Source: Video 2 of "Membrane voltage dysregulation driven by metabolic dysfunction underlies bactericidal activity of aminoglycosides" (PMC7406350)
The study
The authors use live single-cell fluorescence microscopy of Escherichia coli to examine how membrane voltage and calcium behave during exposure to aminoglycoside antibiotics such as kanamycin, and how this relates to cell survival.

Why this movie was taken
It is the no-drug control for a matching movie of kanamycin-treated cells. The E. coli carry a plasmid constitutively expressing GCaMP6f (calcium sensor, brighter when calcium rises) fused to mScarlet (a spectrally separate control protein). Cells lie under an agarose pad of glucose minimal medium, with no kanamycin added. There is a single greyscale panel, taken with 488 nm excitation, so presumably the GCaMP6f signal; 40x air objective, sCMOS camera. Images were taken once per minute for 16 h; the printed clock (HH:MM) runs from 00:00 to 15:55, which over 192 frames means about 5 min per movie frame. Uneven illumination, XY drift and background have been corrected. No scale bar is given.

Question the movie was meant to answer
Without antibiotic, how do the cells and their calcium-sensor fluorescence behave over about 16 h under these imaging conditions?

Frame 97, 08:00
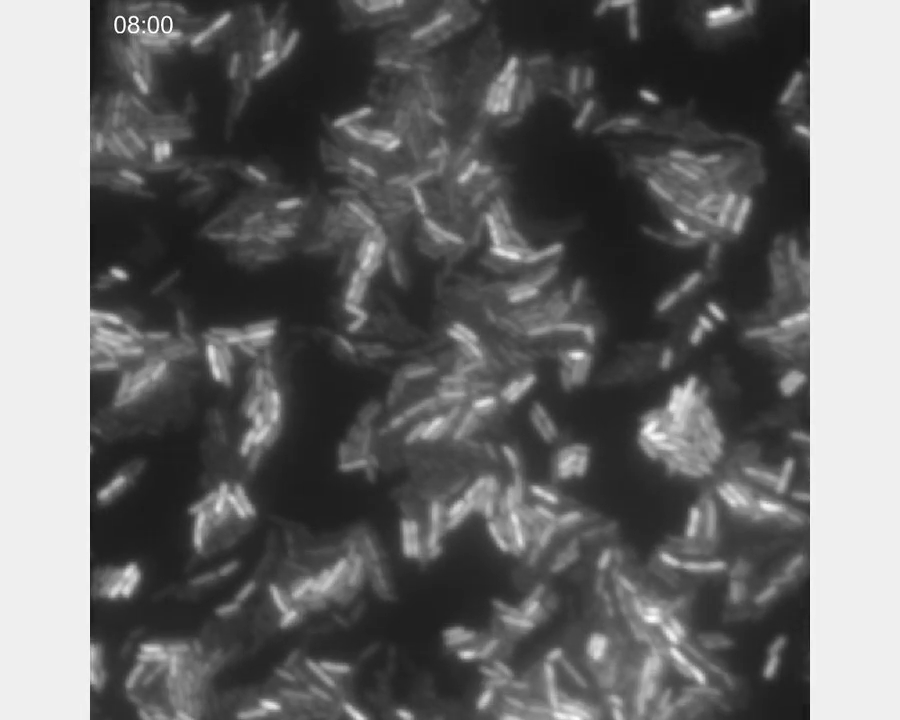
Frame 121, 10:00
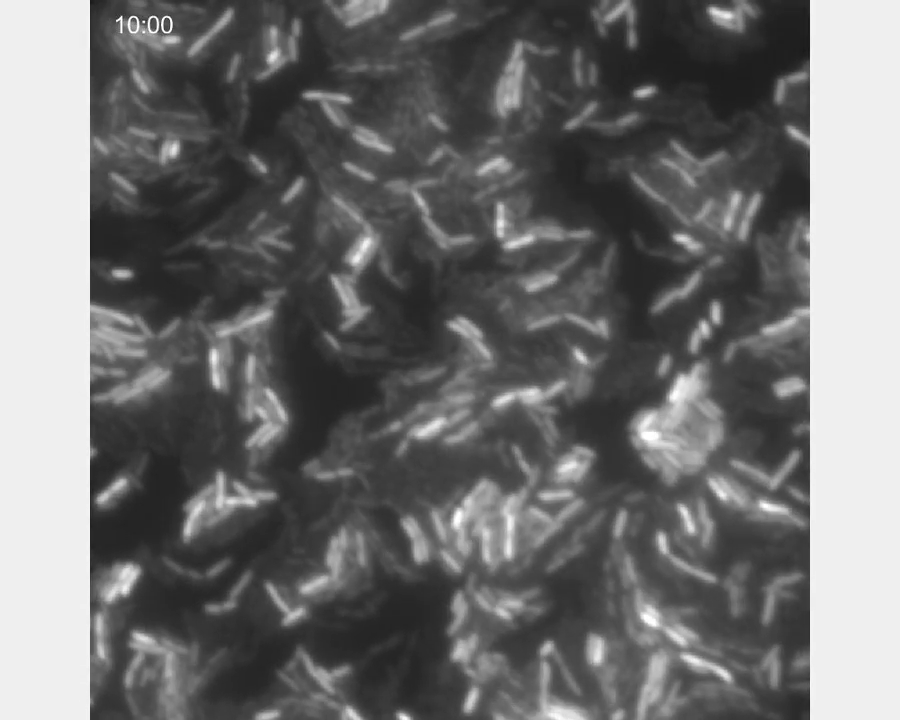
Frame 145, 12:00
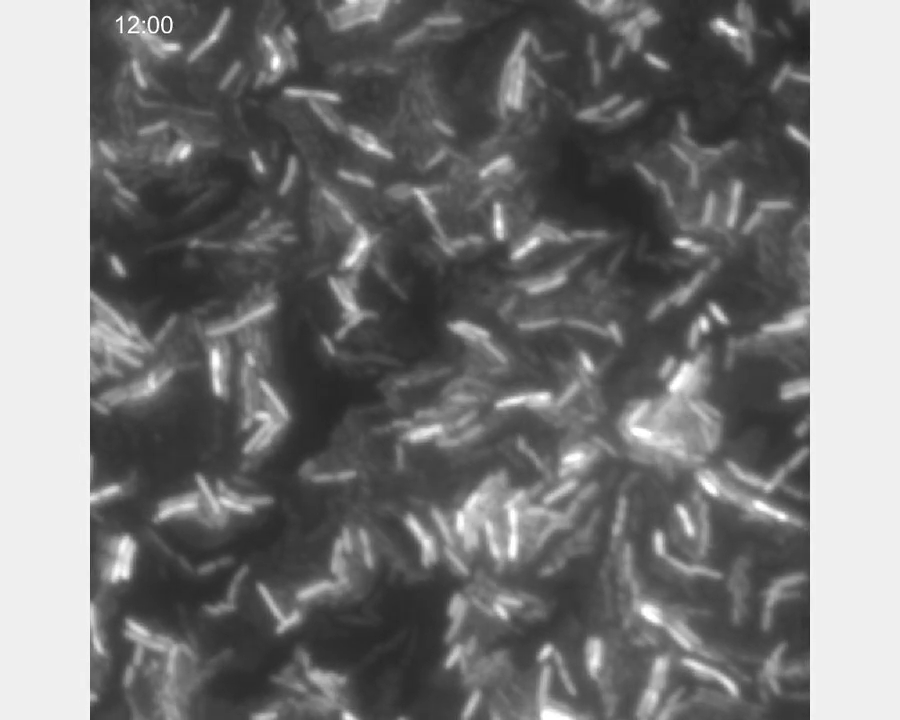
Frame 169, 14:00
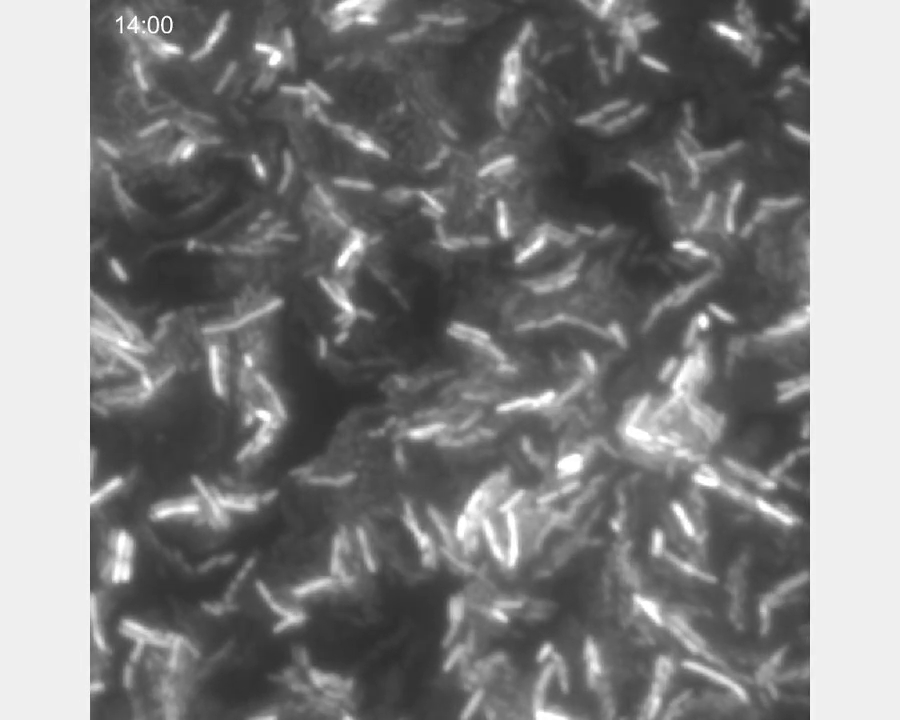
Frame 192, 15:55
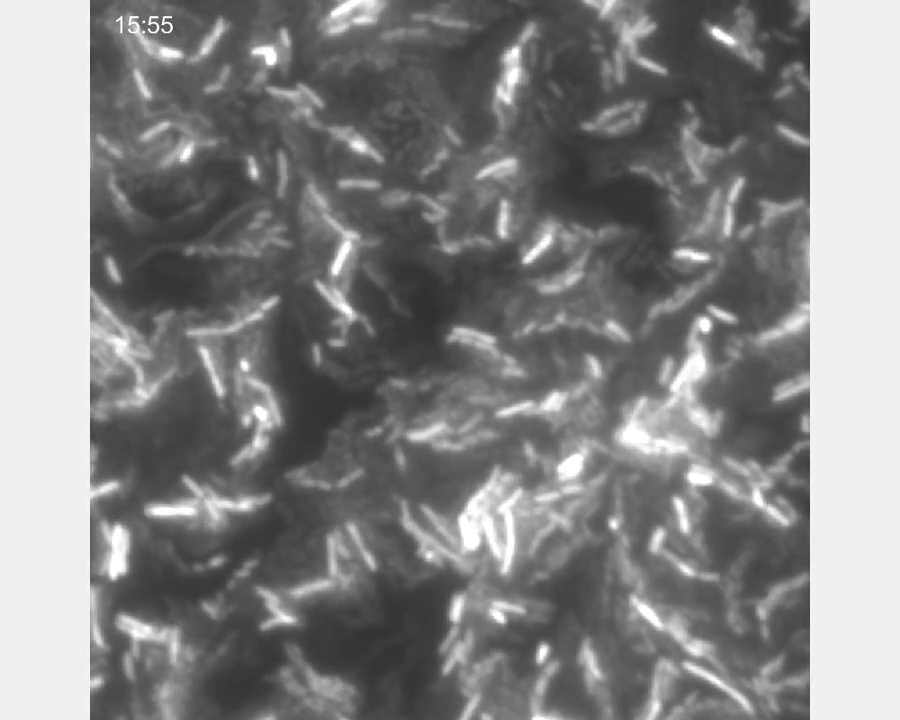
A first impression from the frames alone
Some 'open' gaps may be occupied by cells with almost no sensor. Very faint patches enlarge beside the compact colony, curved faint lines fill the dark upper-left area, and the edges of the upper gap look wavy or stepped. Lineages with little sensor therefore exist near the detection limit. Plasmid loss would make cells invisible without killing them. If such cells fill the gaps, the bright front stops at an occupied boundary, and the argument against crowding as the cause of the arrest weakens.

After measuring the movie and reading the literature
Nearly invisible bacteria grow; some gaps look empty
In this no-drug control, 3 of 13 isolated starting bacteria or clusters that could be measured were very dim, one of them almost invisible, yet they grew into space that looks empty, while three dark pockets checked closely show no detectable cells when growth stops at about 11 hours.

The first reader suspected that dark gaps between untreated E. coli colonies hide cells with almost no sensor. Stretching averaged frames shows that this is partly right.

What could not be tested comes first. Nothing here shows cells independently of the sensor: there is no phase contrast, dye or mScarlet image. Emptiness of a gap and the reason for dimness are therefore inferences.

Faint lineages are real. Of 13 isolated founders, three are dim, and one, in the dark upper-left area, is almost invisible: about 5 grey levels above background where typical cells sit near 44. After a small early fall its area rises from 261 px (frame 20) to 873 px (frame 90), at roughly an eighth of normal contrast. A second, beside the compact colony, becomes the patch that the first reader saw. The top-right area, apparently empty at 8 h, holds faint mottled material by 11-12 h.

The largest gaps look different. I examined three cores, 1.8% of the field. None shows anything like a faint cell at frames 110-150. Simulated lone rods as dim as the dimmest lineage would be found in 98-100% of trials, but rods at one grey level are mostly missed, and a continuous unlabelled layer would escape this test. Brighter material lay in parts of these areas earlier, near their rims, so they were not always untouched. I think the three cores are probably bare (75%). Most other dark regions are too small or too close to glare to judge; only 24 of 46 stay at floor level to the end.

Motion drops sharply near 11:00, and loss of dark pixels falls from about 24% to 3% per 90 min. If the three cores are bare, crowding alone does not explain the stop beside them. Its cause was not tested.

Why the founders are dim is also open. Carbenicillin was omitted from experiments, so low plasmid dosage or loss is plausible; parallel brightening favours low expression, and low calcium is not excluded. The dim three grew about one doubling in 2.3 h against a third for ten bright founders (p=0.014, split chosen afterwards), but there is no trend among the bright ones (p=0.49), and Video 3 does not confirm it (p=0.60 and 0.28).

The paper describes such fields as filled or overgrown and does not discuss dim lineages in the passages and figures read. Label loss without growth loss is well documented, most closely in PMC9632041. This is a useful caution about counting cells by sensor fluorescence, not a new phenomenon.

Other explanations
R1: the gap cores hold a continuous layer of cells with no signal, ~15%. For: a uniform layer gives no texture, rods at +1 are mostly missed, and the displayed floor rises from 4 to ~50 so darkness is no proof. Against: the dimmest lineage found is at +5, and dark area was being lost to in-growth until ~11:00. Not excluded.
R2: faint patches are glare, compression blocks or halo, ~3%. For: blocks and halos are obvious at this stretch. Against: rods and edges resolved, area growth over 100 frames.
R3: faint material is out of focus in another layer: ~15% for the late top-right material, ~3% for the three founders, which are resolved early.
R4: debris or dead cells, ~2%. Against: all 3 enlarge.
R5: low calcium rather than little sensor, ~20%. No mScarlet image is shown, so untested.
R6: dimness is a result of faster growth (dilution), ~30% as a contributor. Against: no graded trend among 10 bright founders.

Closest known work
Nearest: PMC9632041 (opened): E. coli with a constitutive fluorescent-reporter plasmid; flow cytometry shows plasmid-free cells arising without selection and taking over. Same: loss of label without loss of growth. Differs: fermenter, no lineages on a pad.
PMC6604956 (opened): GFP plasmid lost without selection in E. coli O157:H7; non-fluorescent colonies confirmed plasmid-free, so fluorescence undercounts cells. It reports no significant plasmid burden, which goes against a growth advantage.
PMC3061898 (opened): plasmid-free E. coli overgrow bearers in a chemostat; no microscopy.
PMC6170782 (opened): engineered plasmid segregation marks lineage domains in colonies.
Left as new: only that this movie's GCaMP control contains such dim lineages, and that three gaps look bare at the stop.

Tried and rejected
Band-pass SD as occupancy test: gap-edge slopes give the same SD as faint patches, so the maximum was used; at f185 the fixed core masks give maxima of 2.0-2.8, comparable with faint controls, probably because cells encroach on them, so cores are judged only to f150. Frame 5-90 maxima in A (up to 8.95) and f90 in F (8.33) show bright material crossing the mask. Gap area tracking: A and F shrink, but B's tracked area collapses to 28-125 px at f109-f121 because the darkest pixel jumps elsewhere, so B is not used for shrinkage. Founder search by quadratic fit: spoiled by bright cells in the box. First patch C areas merged with glare. Absolute floor as emptiness test: rises with total signal. Video 1 growth of isolated objects: none passed the filter. Graded brightness-growth law: p=0.49 among bright founders. Video 3 replication: p=0.60 and 0.28. My earlier statement that Video 3 repeats the pattern is withdrawn.

